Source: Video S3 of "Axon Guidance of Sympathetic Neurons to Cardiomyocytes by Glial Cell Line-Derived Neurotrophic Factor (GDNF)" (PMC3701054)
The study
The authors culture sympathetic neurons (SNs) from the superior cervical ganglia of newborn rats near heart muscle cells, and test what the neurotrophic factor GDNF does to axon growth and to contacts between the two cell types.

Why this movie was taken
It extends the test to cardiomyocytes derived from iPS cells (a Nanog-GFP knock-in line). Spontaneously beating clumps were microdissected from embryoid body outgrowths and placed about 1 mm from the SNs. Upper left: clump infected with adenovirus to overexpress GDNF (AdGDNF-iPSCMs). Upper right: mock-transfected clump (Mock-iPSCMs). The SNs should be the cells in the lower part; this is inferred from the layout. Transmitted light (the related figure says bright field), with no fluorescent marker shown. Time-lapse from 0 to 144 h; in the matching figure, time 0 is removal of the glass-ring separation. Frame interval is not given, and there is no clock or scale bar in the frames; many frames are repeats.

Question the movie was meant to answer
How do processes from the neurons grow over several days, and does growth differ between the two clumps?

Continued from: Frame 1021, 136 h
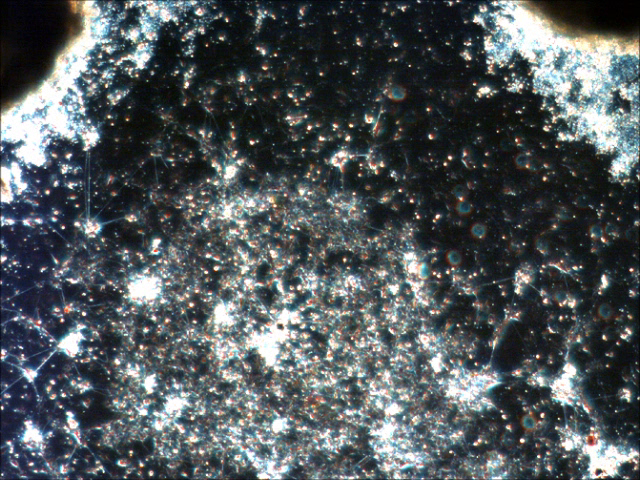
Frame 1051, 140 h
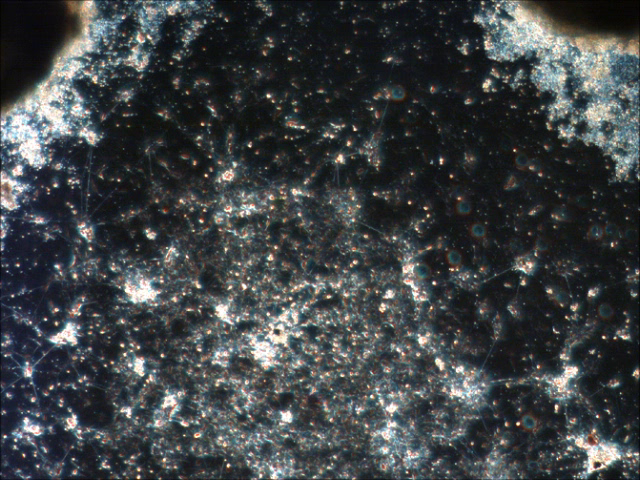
The neurons are holding their link to the patch beside the AdGDNF clump. The two fine threads seen at 136 h still run from the node to the patch edge, though they look fainter in this dimmer image and the node has shifted slightly. Some straight bundle has now left this node toward the patch in every image since 116 h, as adherent, tensioned neurites would, although its outer end was sometimes hard to trace. It still ends in attached material, so cardiomyocyte contact remains unproven.

On the mock-facing shoulder, the oval opening loses its outline. A straight cord now ties the shoulder to the outer cluster, and a second thread angles outward, probably as neurites pull free of the rim and straighten. A cluster farther out keeps its thread back toward the network, but nothing visibly reaches the mock patch, which looks more broken up while its edge barely moves.

Near the midline, the strand lengthens again, so its shortening at 136 h was temporary. The left-flank node becomes star-shaped as its cord to the hub thins. The leftward bias persists without clearly growing.

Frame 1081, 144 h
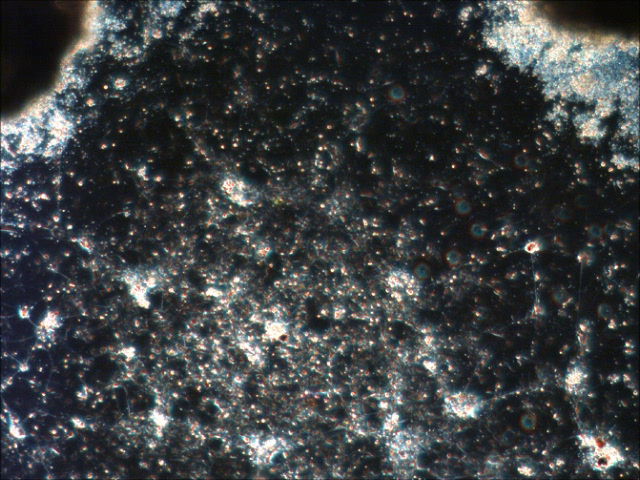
The neurons' link to the patch beside AdGDNF has largely given way. The paired threads held through 140 h are gone, the node that anchored them has flattened, and the patch edge they met has drawn back. One faint, beaded thread still hangs from the patch toward the front, but it does not clearly join the node. Tension on a retreating anchor probably broke or detached the neurites, with beading perhaps reflecting slack or degenerating axon.

The mock-facing side behaves differently. The shoulder mass contracts and rounds up but keeps its straight cord to the outer cluster, so that sideways bundle outlasts the AdGDNF link. Farther out, two small clusters stand on straight threads; the more advanced has moved outward since 140 h, probably the tethered outpost carried forward by cell migration. None reaches mock. Elsewhere the network trades reach for compaction: the midline strand disappears, the front cluster beside it enlarges, and the left-flank hub loses the cord to its neighbour.

Across six days, denser growth and a link lasting about a day favour AdGDNF. Yet unequal distances, cells beside that clump and untraced cardiomyocyte contact mean this movie alone cannot prove attraction.

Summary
Newborn sympathetic neurons extend neurites by growth cones, which read adhesion and target-derived factors; neurites adhere into bundles and pull on their anchors. Here the presumed neurons began as small clusters joined by short strands (0 h). By 28 h, a round aggregate, probably a ganglion fragment, had a broad radial fringe, while flank clusters became star-shaped and linked by straight, apparently tensioned cords. By 68 h, fine outgrowth, probably neurites mixed with migrating cells, formed a continuous carpet as the aggregate's core shrank to about a fifth of its early area. From 52 h the front advanced mainly on the AdGDNF side, with a branching web there at 96–104 h. A cord met the patch attached beside that clump at 116 h; a bundle stayed on its node through 140 h, its outer end sometimes too faint to trace, and was gone by 144 h. Mock tissue withdrew farther, uncovering an attached patch, whereas cells probably spread outward from the AdGDNF clump from about 48 h. By 144 h the carpet was thinner and cells had gathered into compact clusters, so growth ended in remodelling rather than stable innervation.

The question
The movie answers this partly. Over days, processes extend, bundle, retract and regrow rather than advance steadily. Growth does differ: coverage of the strip ahead of the AdGDNF-facing front rose from about 5% at 44 h to a peak near 27% at 96 h, then held around 15–20% outside one overbright image, while the matching mock-facing strip stayed near 6–11%. The only traced link, at 116–140 h, also lies on the AdGDNF side. Growth toward mock was not absent: a midline strand leaned that way from 100 to 140 h, and outer processes and tethered clusters persisted at 80–144 h, but none reached the mock patch. This fits GDNF promoting or attracting axons. However, the link ends in cells or material beside the clump, not traceable cardiomyocytes. Mock tissue withdrew farther, and only one pair of clumps is shown. Without axon labels, attraction cannot be separated from general growth promotion, distance or motile cells.

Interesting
1. The two patches probably arise differently. The mock patch is exposed as its clump withdraws, its outer edge almost fixed from 56 to 104 h. Beside AdGDNF, bright cells cover ground that was nearly bare until 48 h, filling almost half of a strip by 76 h, so cells probably migrate out and then meet the neurites. The difference is clear; cell identity and origin are uncertain. Staining for vimentin, cardiac troponin and laminin, with tracked nuclei, would test whether GDNF tissue sheds stromal cells that guide axons.

2. The round aggregate's core shrinks mostly between 20 and 48 h, while its fringe peaks near 40 h and then thins into the carpet, suggesting that it exports cells as well as neurites. Schwann cells are known to migrate out of superior cervical ganglion explants along axons (PMC3445819). I am moderately confident; cell death, compaction or cover by the bright fringe could also shrink it. Tracking nuclei, with neuronal, glial and death markers, would distinguish these.

3. Cords repeatedly merge, straighten and vanish, and the carpet thins into clusters by 144 h. In olfactory axons, bundling reflects adhesion competing with tension (PMC5478281); here tension may win where neurites lack firm targets, or neurons may be degenerating. The remodelling is clear; its cause is a guess. Laser cutting for recoil, stronger laminin coating, and survival dyes with added NGF would separate these.

